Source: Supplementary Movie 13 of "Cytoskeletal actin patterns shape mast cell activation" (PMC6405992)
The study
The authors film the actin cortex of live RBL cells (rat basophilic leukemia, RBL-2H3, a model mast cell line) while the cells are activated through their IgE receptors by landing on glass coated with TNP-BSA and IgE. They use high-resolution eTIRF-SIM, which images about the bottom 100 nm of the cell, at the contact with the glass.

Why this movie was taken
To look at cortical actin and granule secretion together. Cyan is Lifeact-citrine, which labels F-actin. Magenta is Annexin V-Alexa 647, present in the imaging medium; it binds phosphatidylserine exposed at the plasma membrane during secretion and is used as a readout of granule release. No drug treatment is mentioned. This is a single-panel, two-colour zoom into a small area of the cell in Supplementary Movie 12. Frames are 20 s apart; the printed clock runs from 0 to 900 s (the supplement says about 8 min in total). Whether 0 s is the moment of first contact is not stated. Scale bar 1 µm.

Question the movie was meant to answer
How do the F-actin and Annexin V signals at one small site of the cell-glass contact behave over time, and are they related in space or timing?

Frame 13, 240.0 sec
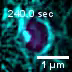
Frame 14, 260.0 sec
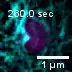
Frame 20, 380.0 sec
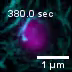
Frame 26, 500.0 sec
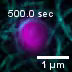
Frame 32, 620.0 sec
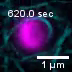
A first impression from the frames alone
Dense rim actin shifts around the upper half of the site: left wall, then upper left, top and right side. Seen: the dense rim lies on the left at 260-400 s, at the upper left by 500 s and along the top at 540-560 s. A thin extension reaches the upper right at 580 s, a smooth dense arc covers the right at 600 s, and it fades by 680 s. The notes treat these as separate regrowth events, but together they look like one clockwise progression. Inference: this could be a slow actin wave travelling around a curved membrane, a sliding bundle, or independent bursts that happen to fall in order. A circulating wave on a single fused compartment would be unusual.

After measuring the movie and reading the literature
Actin flares around opening, not circulating wave
At one micrometre-wide gap in a mast cell's actin layer, bright actin at the edge lies first on the left, then upper left, then upper right, but it gets there mostly in two jumps, with little forward movement between them, so one slow wave circling the gap is unlikely.

Limits first: this is one site in one cell, sampled every 20 s, with no marker of membrane or actin nucleation. Cause and mechanism are untested.

As this mast cell spreads on antigen-coated glass, its cortical actin opens a hole about 1 µm wide, where Annexin V then builds up. The first reader saw the dense rim actin shift from left to upper left, top and right, and asked whether one wave was circling.

The coarse order is real. Rim Lifeact is strongest on the left and upper left at 260-400 s, upper left at 500-580 s and upper right at 600-660 s. A straight line through the rim angle fits well: 5.25 deg per frame, R 0.95, post-hoc p 0.008. That is the best evidence for the wave.

But only 10 of 21 steps are clockwise, and the turn comes from two jumps, at 420-440 and 580-600 s. Inside the three phases the slopes are +1.5, -1.0 and -11.2 deg per frame. A right arc is already present at 220-240 s, a right crescent precedes the upper-left phase at 440-480 s, and the upper left brightens again at 700 and 760 s. Fixed positions fit better than drift, but I chose the phases after looking. Part of the brightness change is shared with the field; the 600 s arc is not explained by that.

In the parent movie, S12, a dense front with asters lies directly left of the hole during the left phase, and rim and surroundings point the same way. After 440 s they do not. At the nine other Annexin V sites they agree well in only four, so this is no general rule.

None of those nine sites drifts clockwise as steeply; three slopes are positive, six negative, and one site drifts the other way at 7 deg per frame. An injected rotating arc was recovered at 10 of 10 sites, but at twice the claimed speed, so a slower drift could be missed.

The paper describes the opening and Annexin V rise; Fig. 4b shows two crescents without comment. Actin clearing and re-forming at secretion sites is known (PMC4686765), as are travelling waves in RBL cells (PMC11378572).

My reading, about 70%: separate local actin events, the first being the edge of a cell-wide front. A short slide or extension at 560-600 s remains possible.

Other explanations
(a) One slow clockwise wave along the rim, 260-680 s: about 7%. For: R 0.95, p 0.008, post hoc. Against: almost no advance within phases, order broken, 0 of 9 other sites similar.
(b) A bundle that slides or extends round the rim at 560-600 s only: about 15%. For: at 580 s the arc spans upper left to upper right, at 600 s it reaches the right. Against: two 20 s steps, 1 event; growth of a new arc fits equally.
(c) Focus, contrast, text or compression artefact makes the apparent shift: about 4%. For: sector brightness covaries with far-field contrast, text at the top, chroma blocks near magenta. Against: change of angle while far p95 is constant (580 to 600 s); crescents also visible in Fig. 4b (by eye).
(d) Other, including actin coats assembling on fused granule membrane: about 4% as a full account. Untested; could coexist with the best explanation.

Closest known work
Nearest: PMC6405992 (source, opened). Same site, opening and crescents; what is left is only the angular analysis, which gives a mainly negative answer.
PMC4686765 (opened, passages): Drosophila salivary gland; cortical actin cleared at fusion, then recruited directionally from the plasma membrane onto the granule. Same: clearing then local actin. Differs: direction is along the granule, not round a rim.
PMC5835143 (opened, passages): NK synapse, TIRF-SIM; filament displacement makes and removes clearances. Differs: no rim arcs in those passages.
PMC8794916 (opened, passages): actin rings at Weibel-Palade body fusion sites; no angular movement in those passages.
PMC11378572 (opened, passages): travelling cortical actin waves in RBL-2H3; no rim circulation in those passages.
PMC4289068 (opened, passages): circular dorsal ruffles as rotating spirals, 5-10 min per turn; fibroblast dorsal structures, not secretion sites.
PMC4359923, PMC3388092, PMC4852769 (not opened; abstracts): actin coats on fused granules.

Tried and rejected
Steady drift over 260-680 s: attractive (R 0.95, post-hoc p 0.008), set aside after within-phase fits and a longer window.
Positive control: an arc injected at 11.25 deg/frame was recovered as clockwise at 10 of 10 sites (7.5-15.0 deg/frame, R 0.79-1.00). It is twice as fast as the claimed drift, so sensitivity at 5 deg/frame was not shown. At this site the S12 fit is +3.0, R 0.95 (static 0.92).
Rim follows surroundings as a general rule: rejected; mean cosine -0.03 to 0.84 at the 9 other sites.
Whole-frame template match of S13 in S12 gave false matches; a local same-frame match fixed the site, with weak green scores (0.28-0.5) in late frames but a stable Annexin position. An early arc-extent analysis picked up text remnants; repeated with masking and top excluded.
S3 (4 frames viewed) and S10 (9 frames viewed): not informative.

